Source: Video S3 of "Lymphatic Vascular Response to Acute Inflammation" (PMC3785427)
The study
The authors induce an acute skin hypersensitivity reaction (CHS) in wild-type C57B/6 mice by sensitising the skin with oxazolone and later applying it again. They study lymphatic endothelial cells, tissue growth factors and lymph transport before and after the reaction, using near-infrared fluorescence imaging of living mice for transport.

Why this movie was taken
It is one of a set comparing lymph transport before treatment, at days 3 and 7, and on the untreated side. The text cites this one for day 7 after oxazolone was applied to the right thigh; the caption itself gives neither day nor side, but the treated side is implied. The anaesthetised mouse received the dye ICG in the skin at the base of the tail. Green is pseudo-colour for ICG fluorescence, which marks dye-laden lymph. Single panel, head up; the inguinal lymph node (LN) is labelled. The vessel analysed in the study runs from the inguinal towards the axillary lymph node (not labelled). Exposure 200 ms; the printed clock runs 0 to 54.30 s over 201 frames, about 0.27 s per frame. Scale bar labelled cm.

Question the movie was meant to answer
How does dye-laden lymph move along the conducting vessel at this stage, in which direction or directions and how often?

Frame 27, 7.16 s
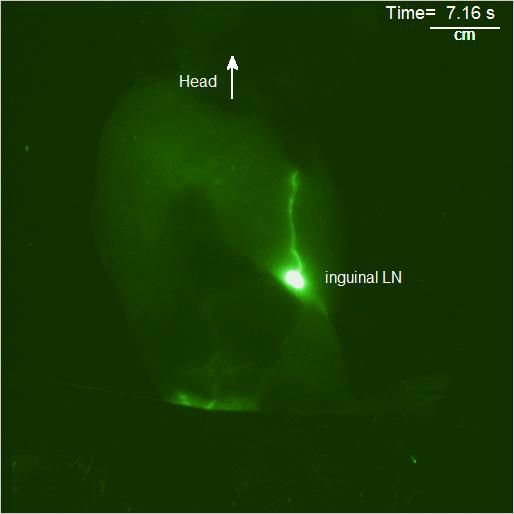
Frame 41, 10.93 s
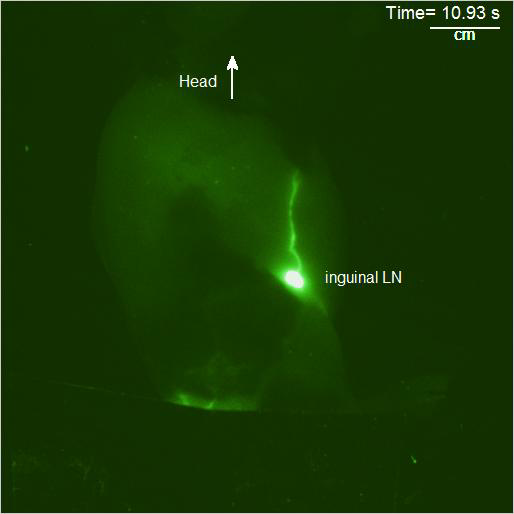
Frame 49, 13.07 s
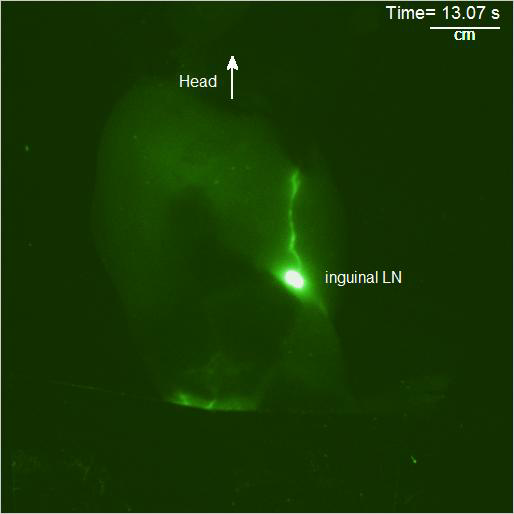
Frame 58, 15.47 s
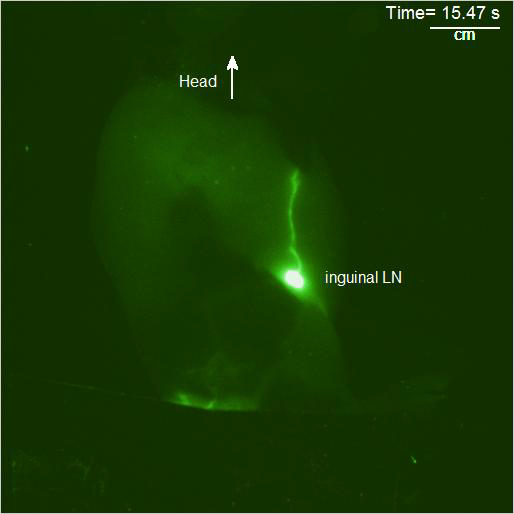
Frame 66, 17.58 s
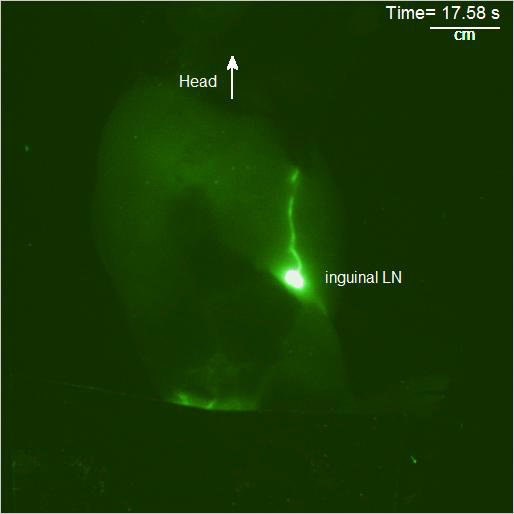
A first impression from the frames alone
The far lymphangion and the mid-vessel may be two separate pacemakers whose phase drifts steadily. Using the onset times in the notes, the far stretch empties near 7.2, 16, 27.3, about 36.8 and 47.2 s, roughly every 10 s. The mid-vessel empties near 10.4, 18, about 27.8, 35.8 and 45.1 s, roughly every 8.7 s. Paired in order, the far stretch leads by about 3.2, 2 and 0.5 s, then lags by about 1 and 2.1 s, so its lead shrinks by a little over 1 s per beat and reverses. The sheets show the key states: thin far stretch at frame 29, isolated gap at frames 63-66, beaded vessel with a dim far stretch at frame 103, and far stretch emptied with a compact tip at frames 138 and 178-179. Inference: one slow drift could link events the notes treat separately, namely the nodeward front at 7-9 s, the solo emptying at 16 s, the reversed order near 27 s and the forward order near 36 and 47 s. The 7-9 s backflow could then be a far-segment contraction against a relaxed mid-vessel, rather than a passive leak. Frame 1, with a dim far stretch and a still-bright tip, fits an earlier far emptying before the recording. Weak points: only five pairs, onset errors of several tenths of a second, and at 7-9 s the tip lost dye instead of gaining it.

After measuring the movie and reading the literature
Neighbouring lymph vessel stretches pump out of step
In one mouse lymph vessel, a short stretch emptied before its neighbour in three beats and after it in the next two, but mismatched rhythms also appear in a movie of the untreated side, and five beats cannot show two independent pacemakers.

The decisive tests cannot be run here: no wall diameter, no calcium, and only 54 s of recording. What is seen is dye leaving and entering stretches of one vessel. Pacemakers are inferred.

A collecting lymphatic is a chain of small pumps, lymphangions, separated by valves. The reader proposed that two stretches keep separate clocks and slide past each other, explaining why lymph sometimes ran backwards.

The timing is right. In a kymograph cleared of breathing frames, the far stretch half-empties near 7.1, 16.0, 27.2, 36.6 and 47.2 s; the mid-vessel, near 11.1, 18.1, 28.1, 36.3 and 45.35 s, after an earlier emptying at 1.65 s. Far leads in three of five beats, then trails in two. This order holds in 30 of 30 window and measure combinations inside rows 182-196, but in 0 of 10 one step nodeward. It is a property of one short stretch.

The meaning is weaker. Any two series with unequal average intervals slide, and these averages are not distinguishable unpaired (p = 0.13). Independent jittering clocks slide one way in 38% of simulations, though as straight as this in only 3%. The straightness comes from matching interval lengths (r = 0.99, four intervals), which might mean coupling rather than free clocks. But pairing each far fall with the previous mid fall turns that correlation to -0.90 and spoils the steady slide. Neither drift nor coupling is established.

The first far event looks different: slowest, with the tip also emptying while the mid-vessel, empty for several seconds, fills. Passive reflux fits best, but the gain exceeds the visible loss and the extreme tip dims as early, so contraction is not excluded.

The other movies limit the claim. On the untreated side (S4) the lower segment falls seven times at 7.3-8.0 s intervals while the upper falls six times, irregularly, sliding unevenly. Pre-treatment S1 misses one beat and then stays roughly locked; day-3 S2 is locked 1:1. Clear mismatch is thus in two of four movies, one of them untreated, so it cannot be credited to inflammation. The near-linear slide with reversal is in this movie alone.

The paper reports the day-7 reflux and plots about 20 s of it; I found no segment-specific rhythm there. Variable entrainment between neighbouring lymphangions is established (also). My conclusion: real out-of-step emptying, a new instance of known behaviour. Steady two-pacemaker drift is possible, about one in eight. Several minutes of recording with wall diameter or calcium at both sites would decide it.

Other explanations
1. Two separate pacemakers with steady drift (the reader's model), about 0.13. For: r = 0.996; increments 1.95, 1.1, 1.3, 1.5 s; S4's upper segment also slides against the lower one, 5 of 5 (rows 104-114) or 4 of 5 (rows 128-140) steps in one direction, by uneven amounts. Against: any two series with unequal mean intervals slide. Independent jittering series with the observed means and SDs give all-positive increments in 38% of simulations and |r| > 0.995 in 2.9%; with equal means, all-same-sign in 13% and |r| > 0.995 in 0.6%. The straightness depends on in-order pairing and on a five-pair sample whose first event looks like reflux. Without it three increments remain (1.1, 1.3, 1.5 s).

2. Weak coupling or shared modulation by load or filling, about 0.35 (overlaps the best explanation). For: paired in order, far and mid intervals rise and fall together, r = 0.99, permutation p 1/24; 0.83-0.997 after adding 0.2 s timing errors. The 36 s beat crosses rows 212 to 188 in order, 35.8 to 36.6 s, as a conducted wave could. Against: four intervals; under the other pairing the correlation is -0.90, so this evidence is weak; the 36 s match may be chance.

3. Passive reflux for the 7-9 s event only, about 0.65. For: slowest fall; tip and far lose dye (-3066, -2949) while midup, mid and low gain (+2113, +5867, +3005) after mid had been empty since about 3 s. Loss at the far stretch's lower edge (6.9 s) coincides with the first gain below it (7.1 s). Against: the extreme tip dims as early (6.6 s); the gain, 10985, exceeds the visible loss, 6015, so dye also came from elsewhere, such as the node side. A retrograde contraction is not excluded.

4. Breathing, drift or encoding artefact, below 0.05. Falls are not locked to breathing (p 0.2-0.8, low power); breathing frames were removed; sum and peak measures agree.

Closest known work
Nearest: PMC12148206 (opened, passages; rat mesenteric segments ex vivo). It states that entrainment between adjacent lymphangions is variable (citing Castorena-Gonzalez 2018, Crowe 1997, McHale 1992, Zawieja 1993), that ex vivo vessels tend to be more entrained than in vivo ones, and that both conduction directions occur. Same: imperfect entrainment, variable direction. Left as new: a beat-by-beat order reversal within five beats in a mouse flank collector imaged non-invasively.
PMC10692214 (opened, passages; model): cites Zawieja 1993 for one lymphangion contracting while its neighbour is in diastole. Same phenomenon, secondhand.
PMC7600536 (opened, passages): Cx45-deficient mouse vessels have multiple switching pacemakers that often fail to entrain the segment; controls have at most two sites. Differs: ex vivo, genetic.
PMC5147819 (opened, passages; model): similar contractions at inconsistent intervals that can synchronise to weak inputs. Differs: theory.
PMC4785392 (opened; one matching passage): NIR imaging of the mouse flank collector; valve opens with the upstream contraction and closes after the downstream one. Same vessel; the passage does not address drift.
PMC6771293: tried, not in the collection. Zawieja 1993 and Crowe 1997 seen only as citations.

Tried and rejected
Breathing-locked timing: not found, low power. Window or measure creating the trend: 40 combinations; holds in rows 182-196, fails at rows 196-202. Alternative pairing: removes the steady slide and reverses the interval correlation to -0.90. Dropping the first far event: three increments and an interval correlation of 0.99 on three values, too few to use. Treatment specificity: not supported, since S4 (untreated side) shows mismatched rhythms. My first draft counted S1 as a repeat; after the phase test I count it only as one missed beat. Wall narrowing: not measurable. A first run on the other movies failed on an array-shape error and was rerun. Two S1 mid fits and one S1 upper fit are unconstrained (errors 14-25 s); detector times agree for the mid fits.

